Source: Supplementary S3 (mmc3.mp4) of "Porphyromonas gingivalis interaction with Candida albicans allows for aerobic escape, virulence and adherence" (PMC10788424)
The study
The authors grow the anaerobic oral bacterium P. gingivalis together with the fungus C. albicans and test how the two affect each other, including survival, protease activity and physical contact.

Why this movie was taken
It belongs to the real-time flow experiments. C. albicans cells were left to settle in a serum-coated microfluidic channel (Bioflux) and grown for 2.5 h under flow to form hyphae. P. gingivalis stained with the dye CFSE was then flowed through at 0.5 dyne/cm2. Single panel, 20x objective: brightfield (grey) shows C. albicans, green fluorescence shows labelled P. gingivalis. The methods give one image every 5 min for 2 h; the printed clock runs from 00:00 to 02:00 hours. Scale bar 50 µm. The file has no strain label: two bacterial strains (W83, ATCC 33277) and two wild-type fungal strains (SC5314, ATCC 10231) were used, as well as fungal mutants, so the pair shown is uncertain.

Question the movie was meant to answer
What happens over time, and where, when labelled bacteria flow past the hyphae?

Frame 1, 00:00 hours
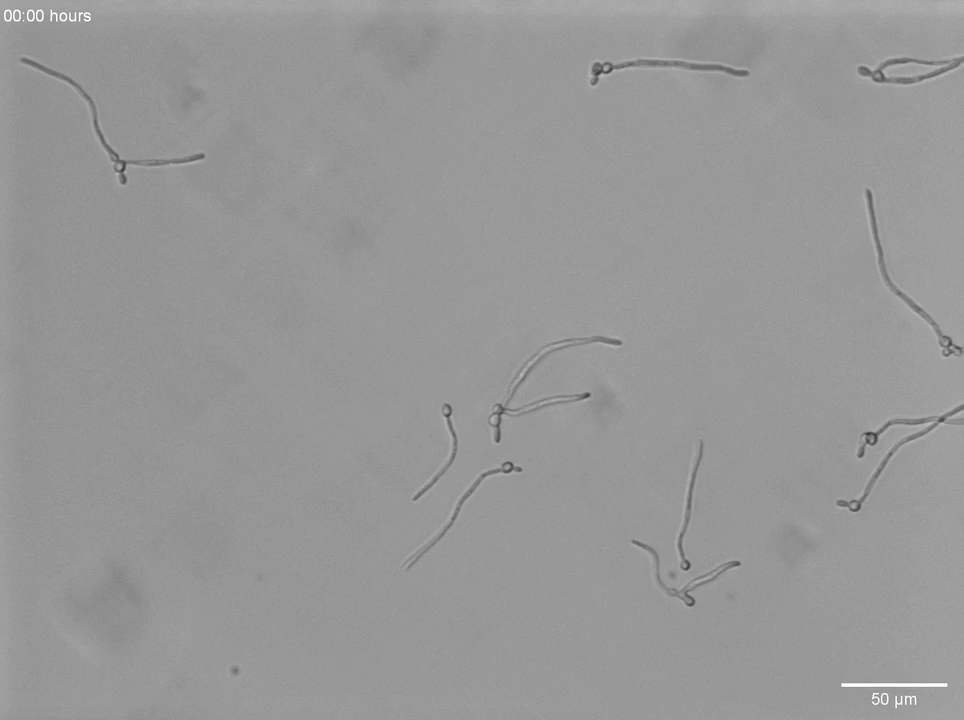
The fungus has already switched from yeast to filamentous growth: most round mother cells carry one or two narrow hyphae, roughly 30-80 µm long, as expected after 2.5 h on serum-coated glass or plastic. Each hypha lengthens at its tip, where secretory vesicles deliver membrane and wall material, while the wall behind stays as a fixed tube. Several mother cells also bear short buds or young outgrowths. Hyphae point in different directions, and changes in their contrast along the length suggest that some parts lie at a different height from the surface, probably lifted into the fluid.

From other work, hyphal walls carry adhesins that yeast cells largely lack, such as Als3 and Hwp1; *P. gingivalis* binds hyphae but rarely yeast or pseudohyphal cells, and a fungal mutant lacking Als3 binds it less (PMC5915736). The bacterium is non-motile, so flow and settling must bring it to the fungus, and a bond must form fast enough and hold against 0.5 dyne/cm². The experiment asks whether labelled bacteria are retained, and whether on hyphae, mother cells or bare surface.

No CFSE signal is visible on fungus or substrate, so this is the state before detectable attachment. The open ground between the sparse hyphae provides an internal comparison for non-specific sticking.

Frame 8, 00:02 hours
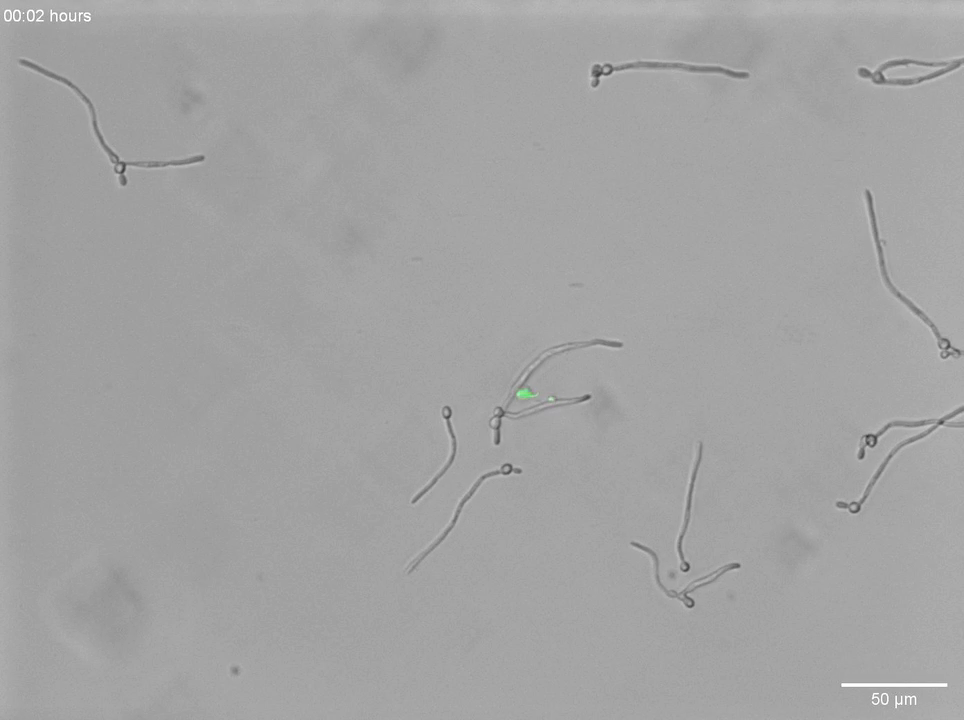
The first labelled *P. gingivalis* have reached the fungus, and they arrive as an aggregate rather than an even coat of single cells. A CFSE-bright clump about 9 µm long lies in the fork between two hyphae of one mother cell, against the longer hypha near its base, with a smaller spot at the side of the shorter hypha. Because this bacterium is only about 1 µm long, the clump must hold many cells.

The fork probably helps by slowing local flow and offering two walls for contact, so trapping could act alongside adhesin bonds. A single frame cannot separate these or show that the hold will last. The clump's thin tail lies along the same axis as faint streaks in the open field, which are probably particles carried by the flow.

The other fungal cells and the bare surface carry no visible CFSE, so capture is still rare. Hyphal growth is too small to measure over two minutes.

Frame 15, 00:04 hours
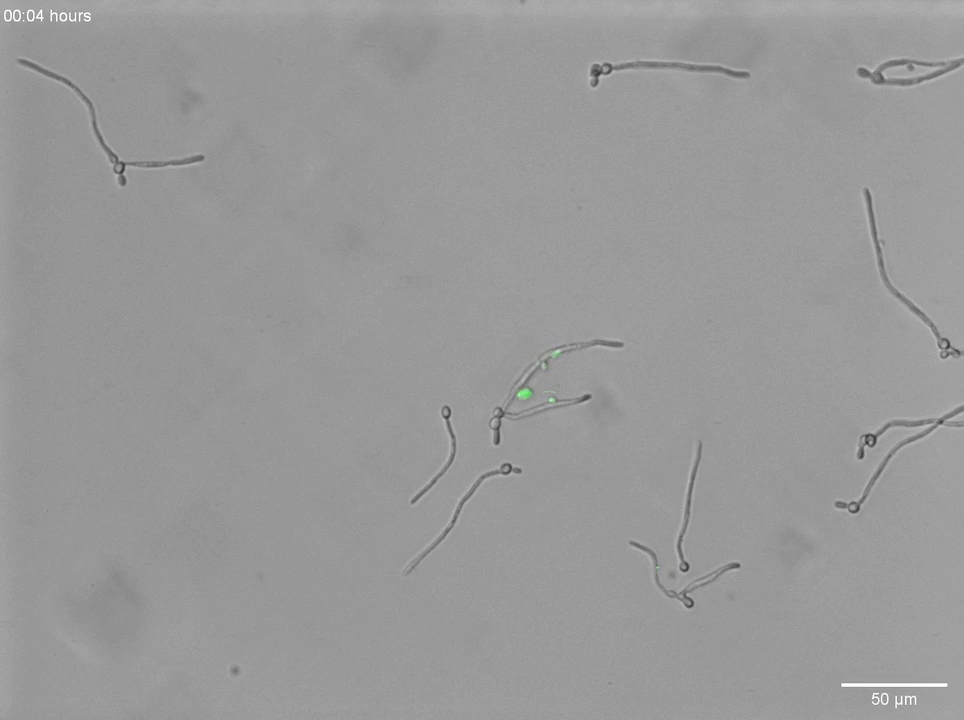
The first bacteria are holding against the flow, and the same fungal cell is capturing more. The large CFSE-labelled clump is still in the fork beside the longer hypha, and the smaller spot persists on the shorter one, so neither was just passing through. The clump has lost its tail and looks more compact, while a thin curved CFSE strand now lies separately beside the shorter hypha's spot. That strand is probably the tail, pulled free, although a new arrival cannot be excluded. The core is held by multiple bonds, by wedging in the fork, or both.

New small CFSE spots now sit farther out along the longer hypha. Capture on the shaft, away from the fork, weakens trapping as the sole explanation and fits adhesion to the hyphal wall. They could be fresh arrivals or pieces shed from the clump; two frames cannot tell.

A hypha of a second fungal cell also carries one tiny CFSE spot, so capture is not limited to the first cell, though it is very uneven. Other hyphae still lack clear CFSE. The bare surface has none either, and its faint streaks have not stayed in place, as expected for drifting particles. Hyphal growth remains too small to measure.

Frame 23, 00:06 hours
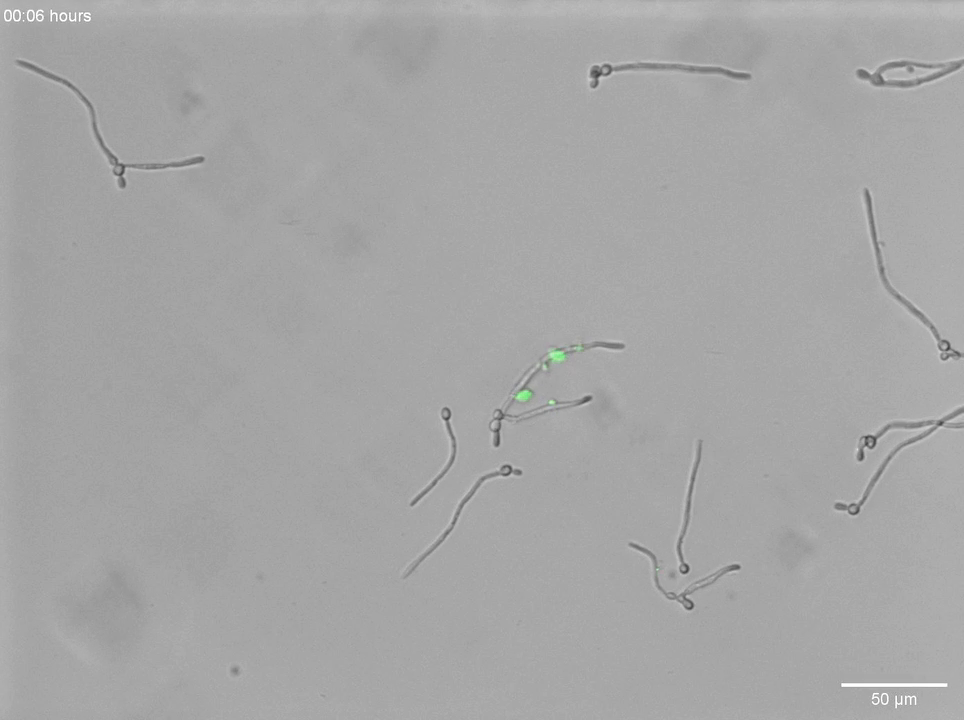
The longer hypha is gathering bacteria at a second site: the small CFSE spot at the bend in its shaft has become a clump roughly 8 µm across, and another small spot has appeared farther toward the tip. The fork clump has kept its size and place, so the new mass is more likely fresh capture from the flow than material shed from it. Division cannot explain it, since *P. gingivalis* takes hours to double.

Growth at an occupied spot suggests either that a whole aggregate landed there or that bound bacteria are catching others. In other work, *P. gingivalis* cells need FimA fimbriae and gingipain activity to clump with one another, although losing one gingipain (Kgp) or the Mfa1 fimbriae increases clumping (PMC2697998). The hypha's final 20 µm or so is still bare.

The tiny CFSE spot on the second cell's hypha has held its place without growing, and the thin strand near the first cell's shorter hypha has gone, so some material is retained and some swept away. Bare surface retains none visibly.

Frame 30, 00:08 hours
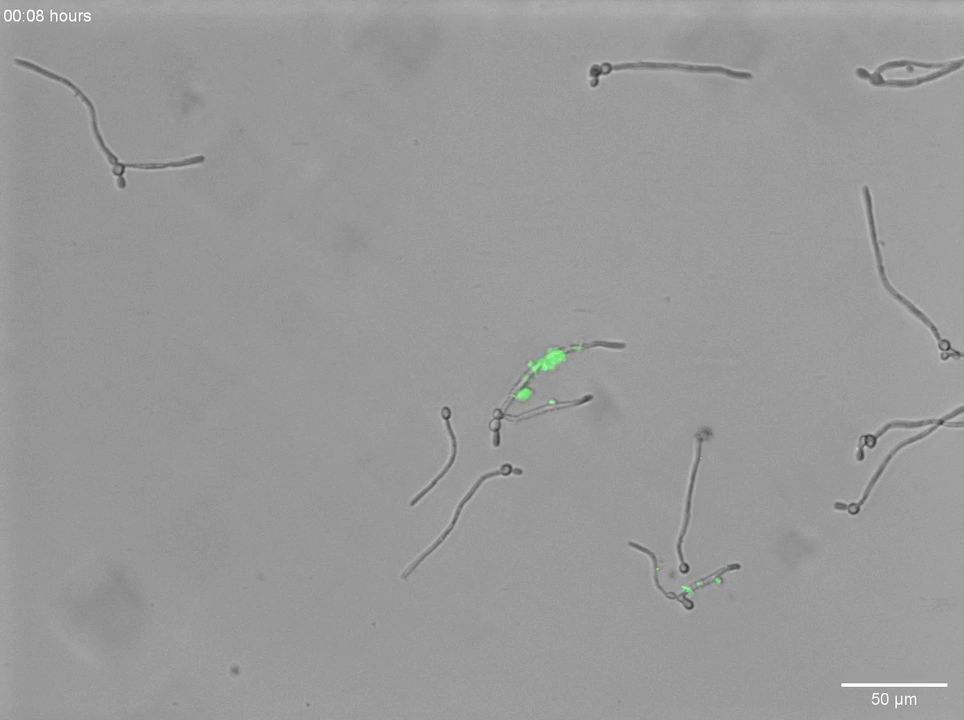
The hyphae are now capturing bacteria faster, and a second fungal cell has become a real collecting site. On the first cell's longer hypha, the CFSE-labelled mass at the bend has spread from about 8 to nearly 20 µm, mainly back along the shaft toward the mother cell. The fork clump has not shrunk, so the added bacteria most likely came from the flow, probably as aggregates sticking to the hyphal wall and to bacteria already held there.

The second cell's previously bare hypha now carries three separate CFSE deposits, from near its base to short of its tip. The most heavily loaded shafts look pale and double-edged, so they may be lifted into the flow and intercept more bacteria, while darker, in-focus neighbours remain mostly bare.

A granular mass without clear CFSE has appeared at another hypha's tip. It could be unlabelled or out-of-focus material, or an aggregate that arrived between the fluorescence and brightfield exposures. Bare surface still retains no visible label.

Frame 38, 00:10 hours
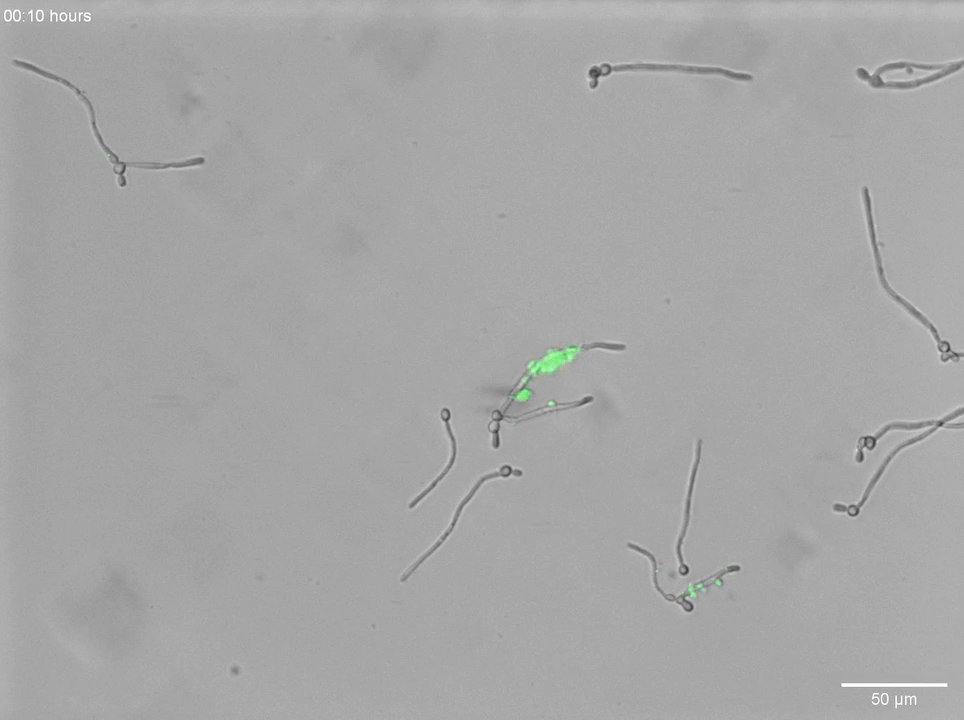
The bacterial mass on the first cell's longer hypha is now growing toward the tip: its CFSE-labelled length has gone from about 20 to 27 µm, absorbing the small spot just beyond it. Neighbouring deposits are thus merging into one sleeve, probably because new aggregates land where bound bacteria already offer sticky surface. The fork clump and the shorter hypha's spot are unchanged, so even on one cell capture favours certain sites. The final 20 µm or so remains bare. Newly made tip wall may have fewer usable adhesins, or the tip may simply intercept less flow.

The second cell gains several small deposits near its hypha's base, while its outer one holds.

The granular mass at the third hypha's tip has gone, leaving no CFSE, so it was passing by or held too weakly to resist flow. A dark, unlabelled streak beside the fork is probably another drifting aggregate, not yet evidence of capture. Most other hyphae and the bare surface still retain no visible label.

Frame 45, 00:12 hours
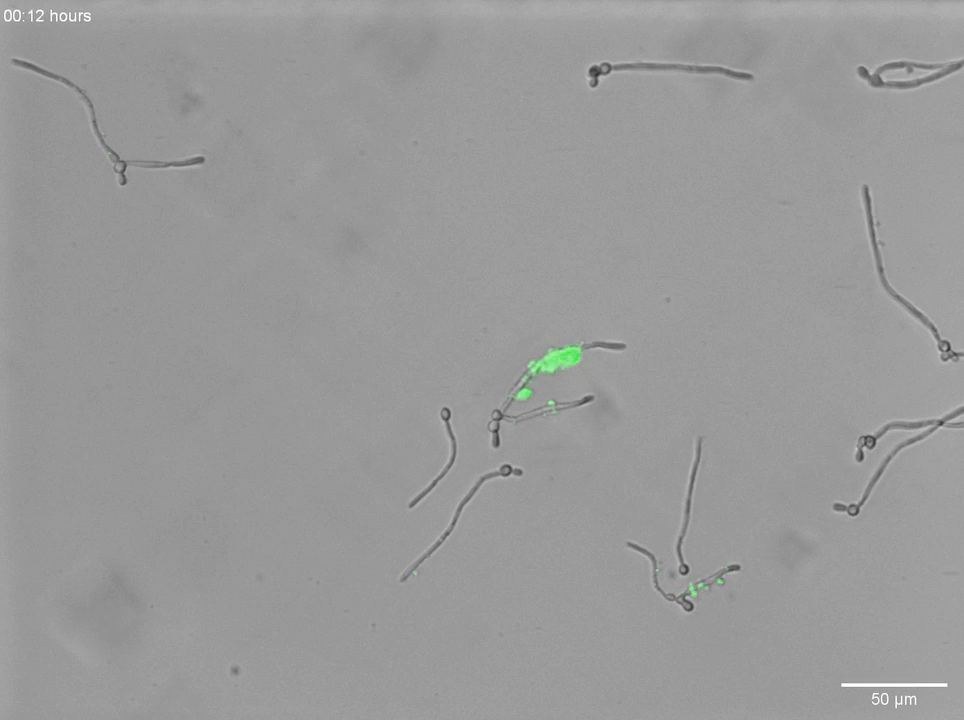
The bacterial sleeve on the first cell's longer hypha is now thickening rather than lengthening. Its tip-facing end has changed from a taper to a blunt, CFSE-dense lobe roughly 9 µm wide, while its length stays near 27 µm. Bacteria there are probably joining others already held, because the added material stands well clear of the narrow fungal wall. Flow could also have folded the loose end back on itself. The fork clump is steady.

The shorter hypha, unchanged until now, gains a second small deposit across the shaft from the first. On the second cell's hypha the deposits keep their places, with only a slight gain in the middle one, so that site has paused.

A further fungal cell shows its first CFSE spot, beside its hypha about 7 µm from the tip. If it holds, it weakens my suggestion that young tip wall captures poorly, and shows that dark, in-focus hyphae can catch bacteria too.

The dark streak by the fork has gone without leaving label, consistent with passing material. Bare surface still retains no visible CFSE.

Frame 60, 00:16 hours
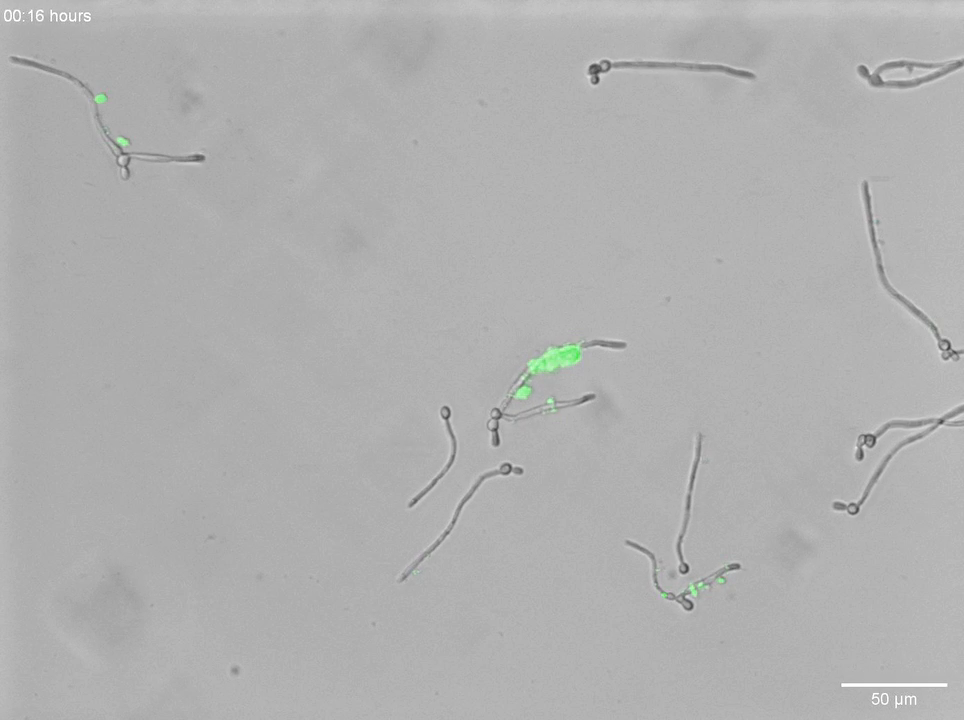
A third fungal cell has become a collecting site, in the same order as the first: bacteria lodge in its hyphal fork, then on the shaft. A CFSE-labelled clump about 6 µm across appeared beside the longer hypha's base by 00:14 and is still there. By 00:16 a second of similar size sits at the shaft's bend, roughly 30 µm from the mother cell. Each appeared at full size where there had been at most a tiny speck, so whole aggregates probably landed. Forks and bends may slow passing aggregates long enough for adhesins to engage, though two cells are little evidence.

This cell's base is also starting to give: its mother cell, steady until 00:12, has shifted nearly 4 µm by 00:16, while both hyphal tips stay in place. The shift began as the first clump arrived, so added drag may have contributed.

The second cell's other hypha, which held only a tiny spot, gains a deposit near its base.

The first cell's sleeve barely changes, so arrivals are intermittent and a loaded hypha does not always keep gaining. The spot near the further cell's tip persists but is fainter, suggesting weak retention or a focus change. Bare surface still holds no visible label.

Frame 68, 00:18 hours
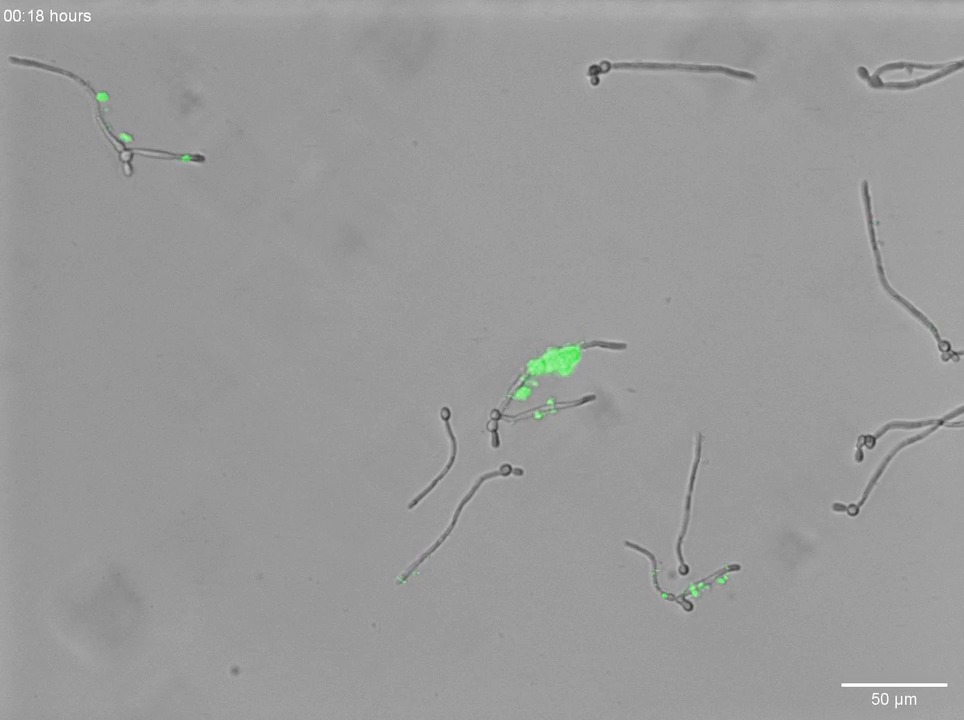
Bacteria are now landing on hyphal tips as well as older shafts. The further cell, whose single spot near the tip had looked weakly held, keeps that spot and gains CFSE at the apex itself. The third cell's shorter hypha, bare until now, catches a clump about 4 µm long some 9 µm from its end. Young wall can therefore hold bacteria at least briefly, so the first cell's bare tip more likely reflects local flow or chance than missing adhesins.

The first cell's sleeve bulges sideways, from about 10 to 14 µm wide at unchanged length. Most of the bulge faces the shorter hypha, beyond reach of the fungal wall, so bacteria there are probably held by other bacteria, although flow could also have reshaped the mass. A small, fainter patch joins the fork clump, and the shorter hypha gains a third deposit closer to the mother cell.

The second cell's outer deposit also enlarges. The open surface still retains no visible label.

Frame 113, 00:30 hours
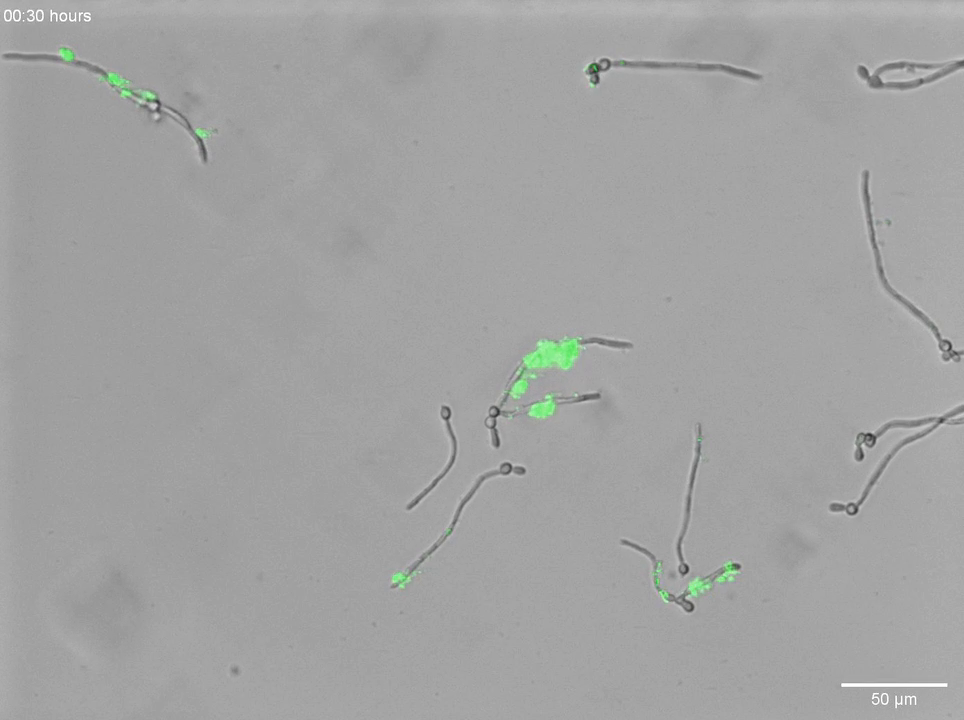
Bacterial bonds survive when their host cell moves. Between 00:18 and 00:20 the third fungal cell, already creeping, buckles: its mother cell jumps about 20 µm, then settles another 7 µm by 00:30, while both hyphal tips stay within a micrometre or so of their places. The blurred mother cell suggests that the base has lifted and the tips are now the anchors. In other work, germ-tube tips are probably the main grip under flow (PMC7595616). The CFSE-labelled clumps travel with the hyphae. A new clump appears on the longer hypha in the same interval, but may not be the cause.

On the first cell's shorter hypha, small deposits draw into one mass by 00:24, then enlarge to about 12 µm by 00:26 and hold, suggesting bacterial cohesion plus fresh capture. The sleeve mainly reshapes into two lobes. The further cell's apical deposit becomes a lasting clump by 00:22, and the second cell's outer deposits nearly reach its tip.

At 00:30 label rises sharply around the buds of another cell, which had held only a trace since 00:22, so capture is not strictly hyphal.

Hyphal growth is now measurable: loaded and unlabelled tips alike advance roughly 3-5 µm in 12 minutes, so attachment has not visibly stopped extension. Open surface is clear except for faint specks up to about 9 µm from the wall of one long hypha, either stuck to the surface or tethered to that hypha.

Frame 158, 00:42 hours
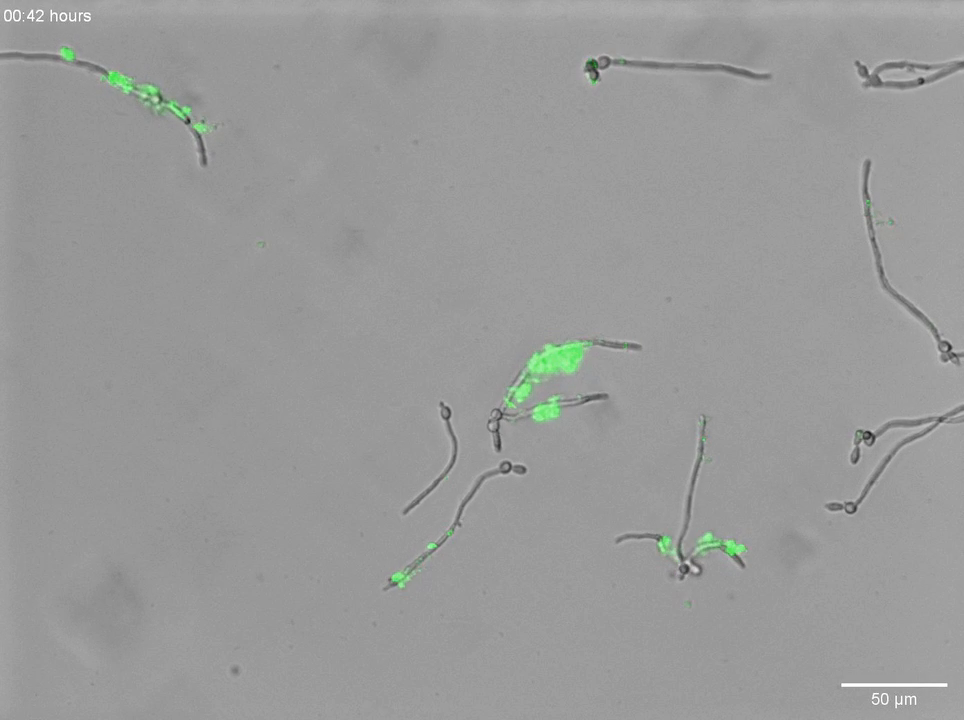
The second fungal cell loses its footing while its hyphae keep their bacteria. Between 00:36 and 00:42 its mother cell shifts about 17 µm to lie beside a neighbouring mother cell, and both hyphae bend with their CFSE-labelled deposits still attached. As in the third cell, the hyphal tips barely move and the mother cell turns pale and blurred, so the base has probably lifted while the tips stay stuck. Drag on the loaded hyphae probably overcame a weak basal anchor. The beaded deposits on one hypha now form a single clump, gathered by bending, cohesion or both. A CFSE speck remains where the mother cell had been, probably residue left on the surface.

Elsewhere capture is modest. The third cell gains deposits near its mother cell and along its shorter hypha, the further cell gains a lasting shaft clump, and the first cell's sleeve is drawn into a smoother spindle. Label on the other cell's buds has lasted 12 minutes, so non-hyphal retention is real.

Hyphae still extend about 4-5 µm, and one unloaded mother cell starts a new outgrowth. The faint specks beside the long hypha persist without spreading over the open surface.

